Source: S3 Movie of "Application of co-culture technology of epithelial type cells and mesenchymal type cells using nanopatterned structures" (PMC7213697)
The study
The authors grow epithelial-type cells (keratinocytes) and mesenchymal-type cells (fibroblasts) on ordinary flat culture dishes or on dishes patterned with nanopores (200 nm diameter, 500 nm deep, 500 nm between centres), and ask whether the surface affects growth differently in the two cell types, with co-culture as the intended use.

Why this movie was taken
It is the flat-dish condition for keratinocytes, one of four single-culture movies (fibroblasts or keratinocytes, flat or nanopatterned). Only keratinocytes are present, on a gelatin-coated flat dish in DMEM with 10% serum; no drug treatment is described. Cells were seeded at 100,000 per 35 mm dish and imaged live after attachment on a Lumascope 720. The image is greyscale-looking transmitted light with no fluorescent marker; one panel, with black bars at left and right. The paper says growth was observed for 72 h, but whether the file spans all of it is not stated. Frame interval and scale are not given, and no clock or scale bar is seen in the first and last frames. The species or line of the keratinocytes is not stated.

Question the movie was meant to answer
How do keratinocytes behave over time on a flat surface, in terms of cell number, division, movement, shape and arrangement?

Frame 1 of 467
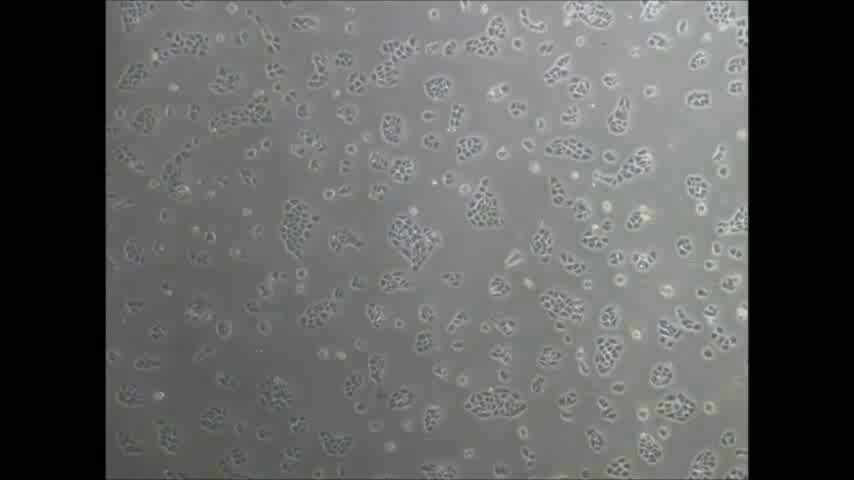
Keratinocytes are epithelial cells that hold the dish through integrins and hold each other through E-cadherin junctions and desmosomes. Standard DMEM with serum supplies roughly millimolar calcium, which in other keratinocyte cultures strengthens these junctions, so the cells tend to grow as cohesive islands rather than scatter as fibroblasts do. An island can enlarge by division, by spreading of its edge cells, or by merging with a neighbour. This movie gives the flat-surface baseline for those behaviours, against which the nanopore dish can be compared.

At the start the culture is attached and sparse. Most keratinocytes already sit in separate islands, from a few cells to several dozen, with single cells between them and much of the gelatin still bare. Within islands the cells are small, polygonal and tightly packed, the cobblestone arrangement of an epithelium, and many island outlines are smooth and rounded, which suggests that cell–cell cohesion is pulling the edges in. The larger islands probably come from clumps that were seeded together, or from division and aggregation before filming; one frame cannot separate these. A few round, phase-bright cells, alone or on islands, could be dividing, poorly attached or dying, and only their later fate will tell.

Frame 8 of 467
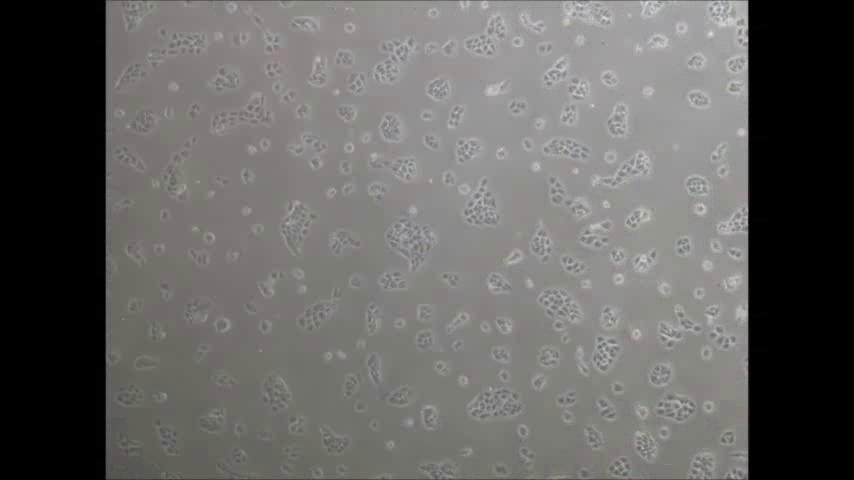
The keratinocytes are remodelling their islands locally, while the culture as a whole stays sparse and in place. The large islands keep their positions and roughly their areas, so adhesion to the gelatin is holding and there is no clear net growth yet. Several small or irregular islands have drawn into more compact shapes with smoother rims, as expected if actomyosin tension, passed between cells through their junctions, shortens the free edge. Elsewhere edge cells reach outward: a small cluster near the centre now appears joined to its larger neighbour by a narrow neck, probably an early merger, and a few small groups have become elongated, probably by protruding and pulling on the substrate.

These differences appear almost all at once in the last frame, but video compression probably held back earlier updates, so their speed cannot be judged. I cannot follow any round, bright cell through a division, so its state remains open.

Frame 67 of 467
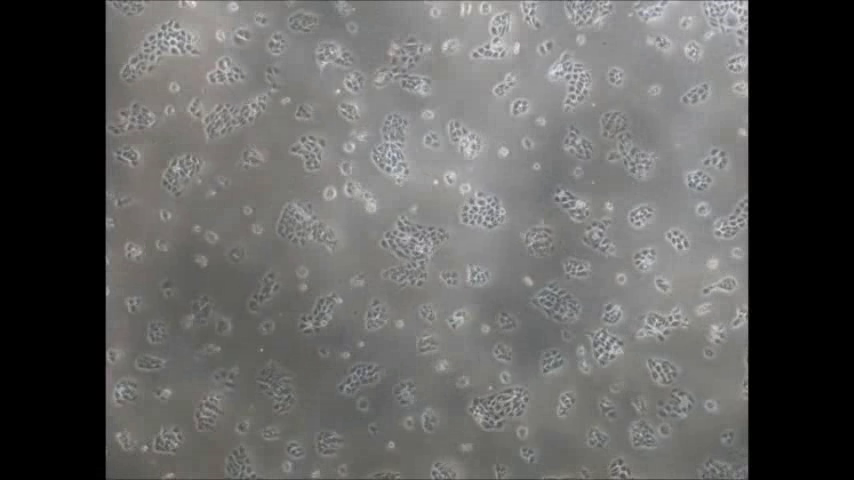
The keratinocytes are now joining their islands into fewer, larger ones, mostly by migration and contact. The large central island sends a narrow strand of cells toward the small cluster below it, and this bridge then broadens until the two are almost continuous. To its right, an elongated single cell reaches a neighbouring island and is taken into its edge; that island then becomes rounder. Two small groups above also fuse, and a pair linked by a neck draws together. Probably, lamellipodia make first contact, E-cadherin junctions hold it, and actomyosin tension then compacts the joined group.

Merging explains the larger islands, and the total area covered by cells barely changes. Division probably adds cells as well: toward the right, a small island that touches no neighbour goes from about five or six cells to about eight, after part of it rounds up and turns bright around frames 37–43, and another isolated island goes from about ten to about fourteen. The cleavage itself is not resolved.

Cohesion does not freeze shape: the pointed island near the centre pulls in its tip, elongates, then rounds again, so edge protrusion and contraction keep competing. Many isolated round cells barely move or spread, suggesting weak attachment or poor viability.

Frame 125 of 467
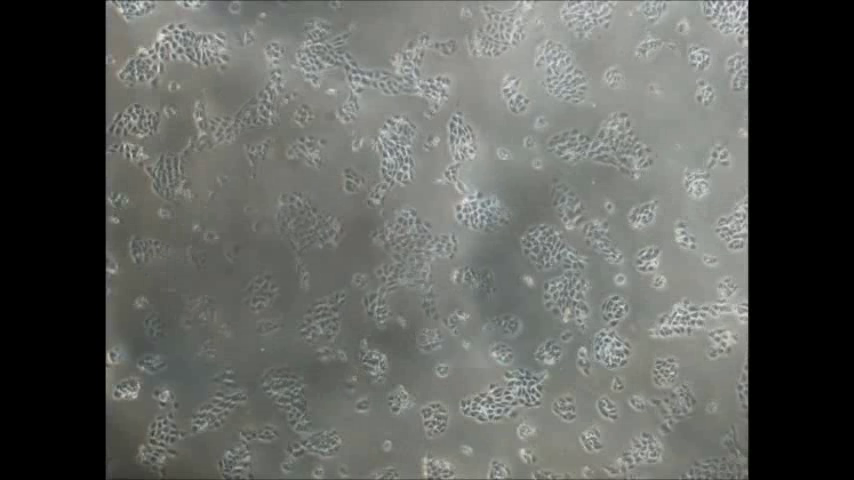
The keratinocytes are turning from separate islands into a linked network, because edge cells bridge gaps faster than tension rounds the groups up. Near the top, several small islands join through narrow, elongated cell strands into one branched chain, while two neighbours at upper right close into a single sheet. Cells within the bridges stay stretched, probably because they pull on the gelatin ahead while junctions hold them to the island behind.

These links are not permanent at first: the bridge between the central island and its lower cluster thins almost to a gap, then re-forms as that cluster sends two arms toward small groups below. Cell contacts probably need time to strengthen against opposing traction.

I should soften my reading of the round cells. Some near the central island spread into a motile strand and end beside the island above. Another, toward the right, enlarges into a two-lobed body and then joins the island above it as a short tail, as expected if it divided and its daughters spread, although the cleavage is not resolved. At least these cells were viable. Isolated islands continue to gain cells without visible mergers, so division probably contributes to their growth, but much gelatin remains bare.

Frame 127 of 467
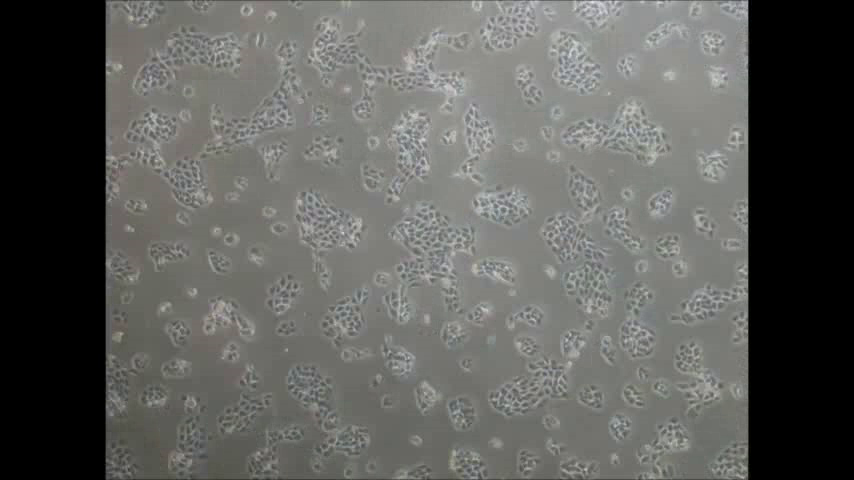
The keratinocytes keep their network while the dish is moved, and a few contacts between islands tighten across the step. The whole field shifts sideways and turns by about two degrees at once, and the patchy haze clears (probably condensation, so cells faint earlier were veiled, not lost). The islands nevertheless keep their relative positions, so integrin-based adhesion held through the disturbance, perhaps handling or a medium change. Once the turn is allowed for, the pattern has changed only about as much as over one or two ordinary image updates, so a long stretch of missing time is unlikely.

Toward the lower right, a round cluster and the island below it now meet across a broader junction, and a compact group touches its irregular neighbour. At upper right, a dumbbell-shaped pair has become one compact group. This fits junctions maturing and actomyosin tension drawing joined cells together. Near the centre, by contrast, a strand reaching from an upper island is now clearly apart from the island below, so close approach does not guarantee a lasting contact.

The clear view allows a rough count: some 20–45% more cells than at the start, with unchanged area per cell, which supports division although no single one is seen here.

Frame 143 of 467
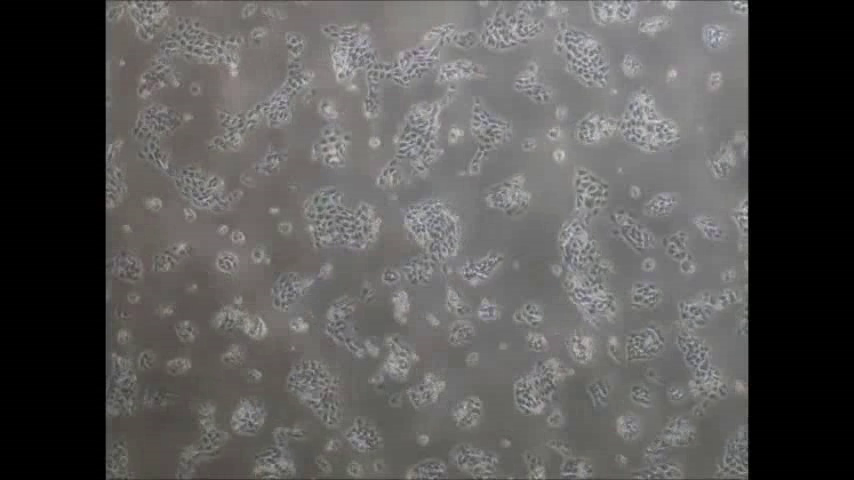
The keratinocytes are contracting and rearranging their links more than they are expanding. The central island withdraws its side lobe early, rounds up, then becomes a dense comma shape whose broad connection to the lower cluster shrinks to a narrow neck. Near the bottom, a long island likewise shortens into a compact mass. Actomyosin tension is probably overcoming edge adhesion here, crowding and thickening the cells, although returning haze makes their brightness unreliable.

Other edges keep advancing. The island above the central one takes in a small neighbour at its lower tail, then sends a narrow strand upward to the branched chain, almost touching it. Farther right, three neighbouring islands now form one long column. The joined pair at upper right, however, narrows to a thin neck, so I overstated its closure into a single sheet: a broad contact can still be pulled back. Bare gelatin remains extensive, and no division can be followed.

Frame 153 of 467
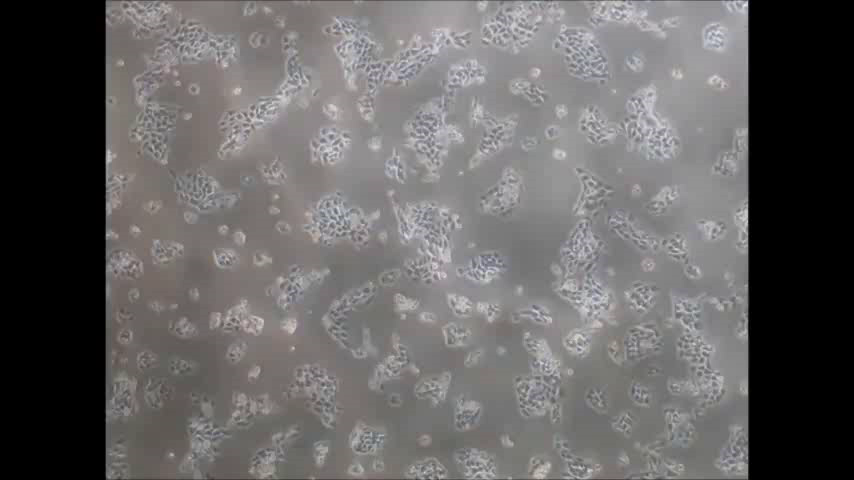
The keratinocytes are exchanging partners: some junction-linked bridges give way while others form, so the network is rewired more than it grows. At upper left, an island draws in the cell tail linking it to its lower neighbour; the link thins to a thread that barely spans the gap, while the same island joins the group above and, through it, the top sheet. Probably, junctions in a one- or two-cell-wide bridge slip or fail when traction from both islands exceeds their strength.

The island above the centre likewise completes its upward contact but sheds a small cluster from its lower tail, so that capture was not lasting. The pair at upper right now appears separated at its neck. On the far right, an elongated island links with a smaller neighbour.

The central island's contraction was temporary: its neck broadens again, it fans out, and one corner extends a thin spike, fitting renewed protrusion. Bare gelatin remains extensive, and no division can be followed.

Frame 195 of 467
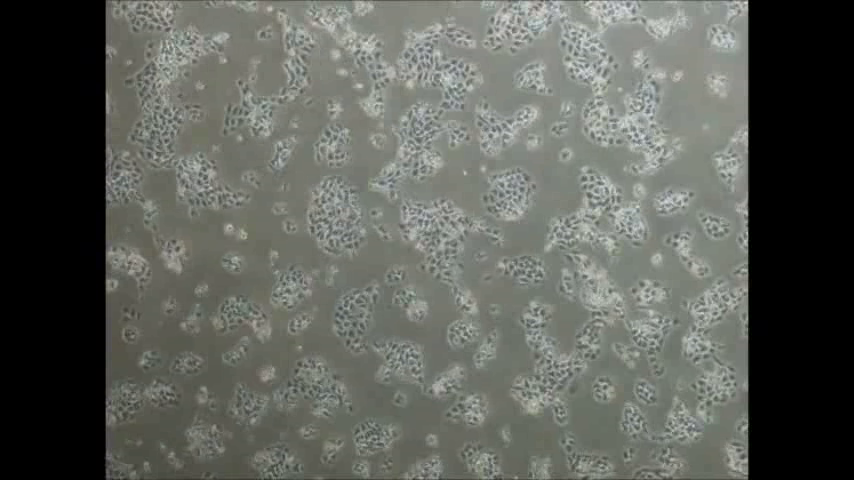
The keratinocytes are now building larger joined sheets faster than links break, although the rewiring continues. At upper left, separate islands close into one long column that takes in the island below. At upper right, the parted pair soon rejoins at its base, and the resulting U-shaped sheet gains a neck to the island above. Right of centre, the pointed island fuses with the elongated strand beside it, while the waist of the column below thins almost to a gap. Probably, new junctions hold where traction is balanced and give way where it is concentrated in a narrow bridge.

Islands without lasting links compact instead. The curved island below the centre shortens into a dense, smooth mass. The one right of the central island becomes a near disc after a thin tail appears and then disappears, by retraction or incorporation. That disc is larger than before with no obvious merger, so spreading or division may contribute, but no mitosis can be followed. Clearing haze and altered contrast make the cells look sharper, which is not evidence of differentiation.

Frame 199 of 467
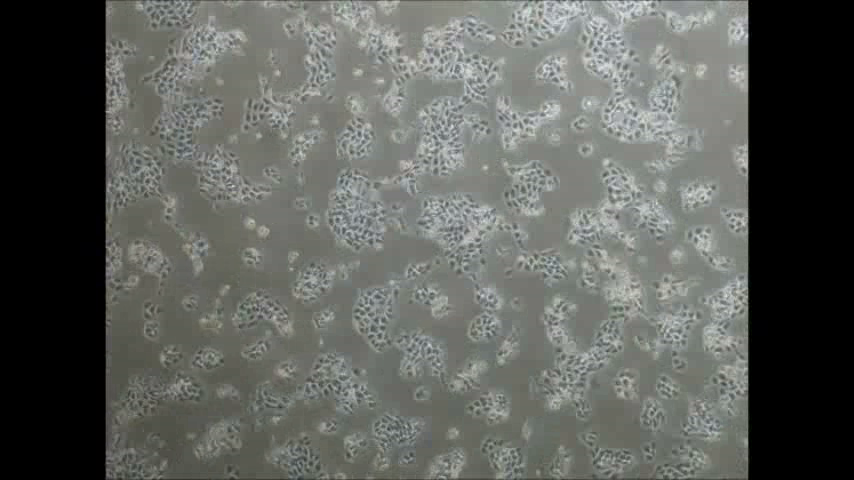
The keratinocytes keep their network through another shift of the dish, while their edges go on remodelling. The whole field moves sideways in one step but islands keep their relative positions, so adhesion held through the disturbance. Outlines change across it only slightly more than between ordinary image updates just before and after, so there is no good evidence of missing time.

Several gaps have narrowed or closed. The two small clusters below the central island now touch, its right arm almost reaches the neighbouring island, and the upper chain appears to meet the top sheet. The island above the central one reaches sideways toward the large oval island. Protruding edge cells probably make these contacts first, with junctions strengthening later.

The disc right of the central island now has a notch and an uneven rim, so its rounding was a temporary balance between tension and protrusion. No division can be followed, and the remaining frames show little further change.

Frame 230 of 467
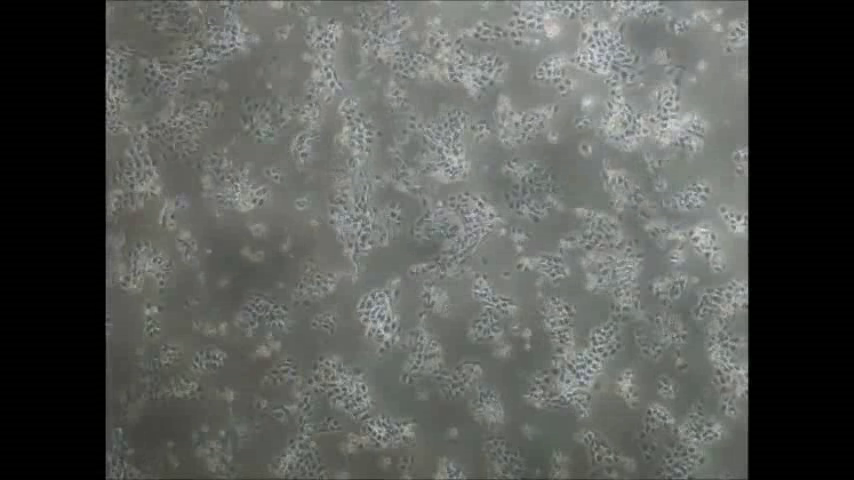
The keratinocytes keep trading contacts, and traction along the new links now stretches whole islands. Left of centre, the large oval island and the smaller one above it close their gap late in the interval and become one long column with a pointed lower end. Cells in its middle look drawn out lengthwise, probably because both ends pull on the gelatin while junctions hold the waist.

The central island first extends strands toward the cluster below, then loses that bridge and sweeps into a curved band with a tail. On the right, three islands join the group below and briefly reach both the pointed island and a far-right neighbour. The assembly then splits: its lower part gathers into a broad, compact sheet while the top island is left separate. Probably, contraction overloads the narrow links.

Near the bottom, small clusters link into an arc. Returning haze makes cover unreliable to judge, and no division can be followed.

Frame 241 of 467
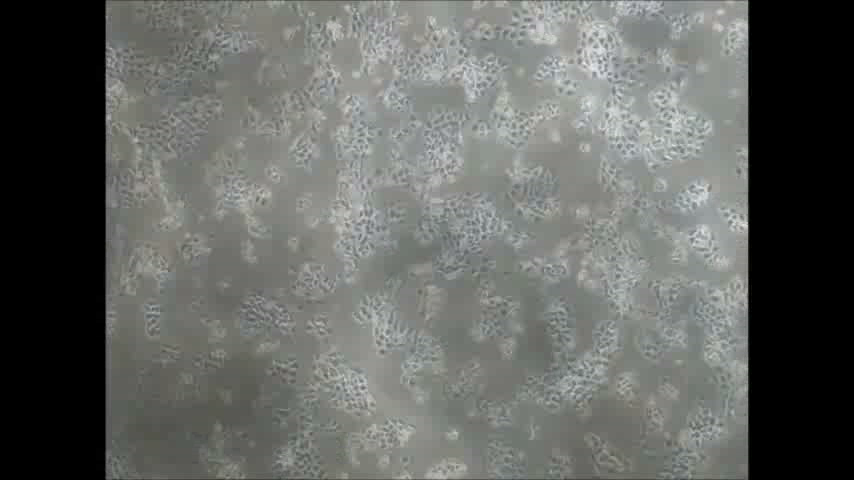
The keratinocytes are again trading weak links for broader contacts, this time mainly around the centre. The central island gradually gives up its curved, tailed shape: its trailing strand shortens, the hollow fills, and it ends as a fuller sheet that nearly meets, or touches, the island above. The tail cells were probably drawn back by junctional tension while edge cells spread into the hollow, so that curved form was a transient.

Below it, the dense compact island lengthens diagonally and, late in the interval, joins the neighbouring cluster across a broader front. Its compaction was therefore reversible, with its cells still able to spread and migrate. That same cluster loses its link to the small groups beyond it early on, so the arc I described did not last. At upper right, the U-shaped sheet looks broader, probably by edge spreading.

Haze still blurs the margins, bare gelatin remains, and no division can be followed, so I cannot separate growth from spreading.

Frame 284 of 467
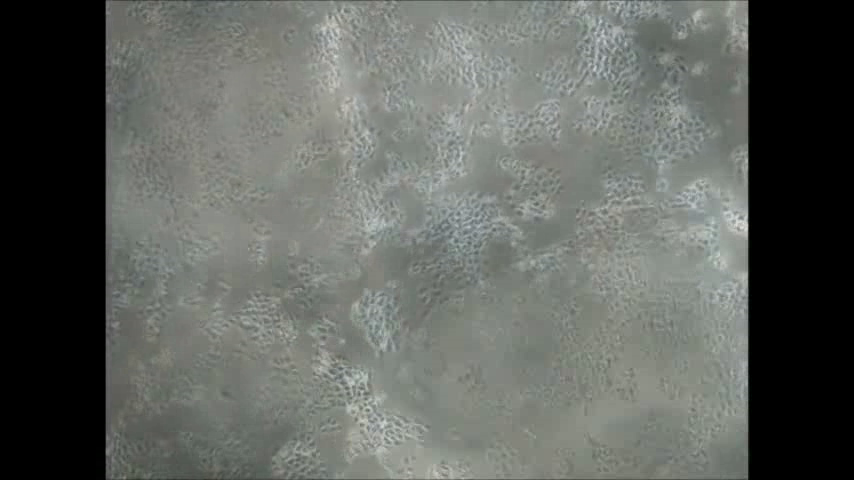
The keratinocytes are consolidating into broader sheets where their edges can be followed, while weaker links are again given up. At lower left, a dense island advances its lower edge, meets the cluster below midway through the interval, and together they become one continuous diagonal band. The island above that band spreads toward its small neighbours until the gaps are nearly closed. On the right, elongated cells now draw two groups together, probably through traction along a new junctional bridge.

The compact island below the centre loses its broad link to the adjoining cluster by mid-interval and rounds into a smooth oval, so the merger I described last was also reversible. The long column left of centre pulls in its pointed lower tip.

Faint cells now appear across much of the lower right and upper left, which may mean fuller cover, but haze lowers contrast there and could hide both gaps and round cells. No division can be followed.

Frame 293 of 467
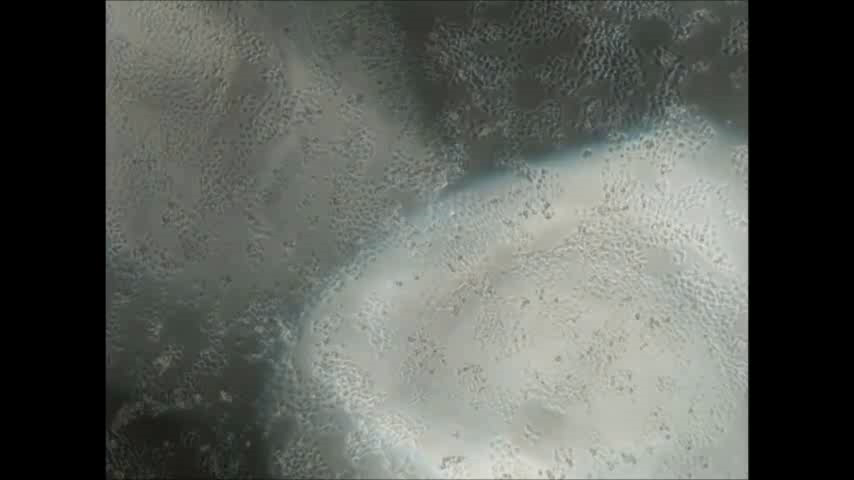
The keratinocytes keep their islands almost unchanged; what changes abruptly is how well they can be seen. Bright optical patches, probably condensation, appear at upper left and later over the lower right, far too quickly to be cell spreading. The islands at upper right hold their positions and gaps throughout, so adhesion to the gelatin and most junctional links persist without an obvious shift of the dish.

The altered light gives a better view of regions that haze had hidden. At upper left the cells form a broad, fairly continuous cobblestone layer, which supports fuller cover there than at the start, through merging, spreading, division or some mix of these. At lower right the cells form small-celled strands and patches, with apparent gaps and many round, dark cells between them, so my suggestion of fuller cover holds less well there. Those round cells could be poorly attached, dying, or in some cases dividing; their sudden visibility is not evidence of new death or mitosis.

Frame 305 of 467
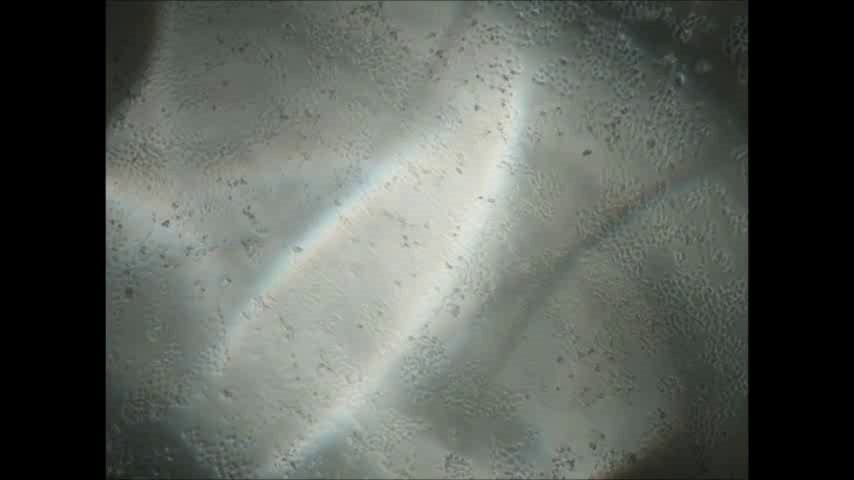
The keratinocytes barely rearrange here: what changes is the light, gradually at first and then in one abrupt step at the end, again probably through condensation. A small compact cluster below the centre, a patch at the bottom edge and several round, dark cells hold their places across that step, so the culture did not shift and adhesion to the dish continues.

The round cells at lower right keep the same spacing throughout. Freely floating cells would probably drift, so they are likely held to the dish or to neighbouring cells, but their viability is unknown. None can be followed through a division.

At the right margin, the new light reveals a broader expanse of small, tightly packed cells, consistent with an epithelial sheet built by earlier merging, spreading or division. At upper left, the cobblestone now looks smoother and more round, dark cells stand out; the lighting change prevents reading this as flattening or new death.

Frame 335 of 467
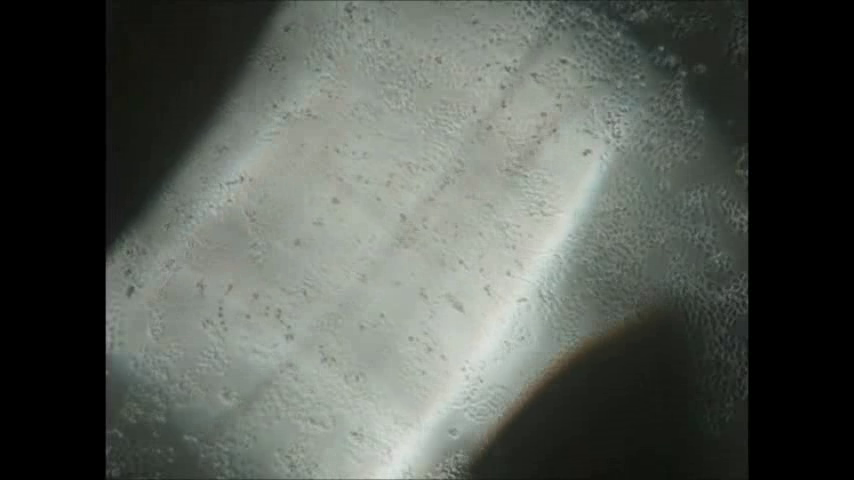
The keratinocytes mostly keep their places. The right-hand sheet may be filling in beside the bright band, but the changing light limits that reading. Several small, tightly packed cells become visible in the area between the sheet and the compact cluster below the centre, first next to the sheet and later closer to the cluster. This fits edge cells spreading while junctions keep them joined, or new cells being added by division. However, the bright band drifts across the same area, probably as condensation changes, and oblique lighting could simply reveal cells already there.

Adhesion is better supported: the lower compact cluster and a large, dark cell at upper right stay put as the light changes around them. The cluster's cells show clearer relief, but that is not reliable evidence of contraction or thickening.

Dark shadows now hide much of the upper-left sheet and the lower-right round cells, so their disappearance does not mean detachment or death. No division can be followed.

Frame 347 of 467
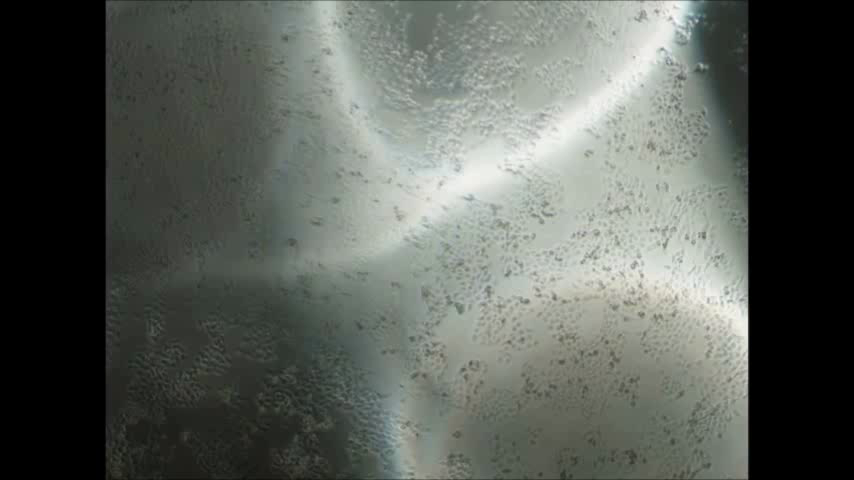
The keratinocytes hold their places: a large dark cell at upper right, scattered cells left of centre and what seems to be the lower compact cluster keep their positions while the light changes abruptly at the end, probably because condensation moved. The dish did not shift, so adhesion to the gelatin persists, and before that step I see no clear migration or loss of contacts.

The lower-right area, freed from shadow, still carries many round, dark cells, singly and in clumps, which supports my view that they had been hidden rather than shed. Faint, small-celled texture lies between many of them, so part of the population probably rests on or within a flatter epithelial layer; they could be dying cells being extruded, poorly attached cells or, for some, mitotic cells. Smooth patches could be bare gelatin or very flat cells.

Similar round cells now show across the right-hand sheet, which had looked like plain cobblestone. Because lighting changes its texture this much, my suggestion that it was filling in is weakened. No division can be followed.

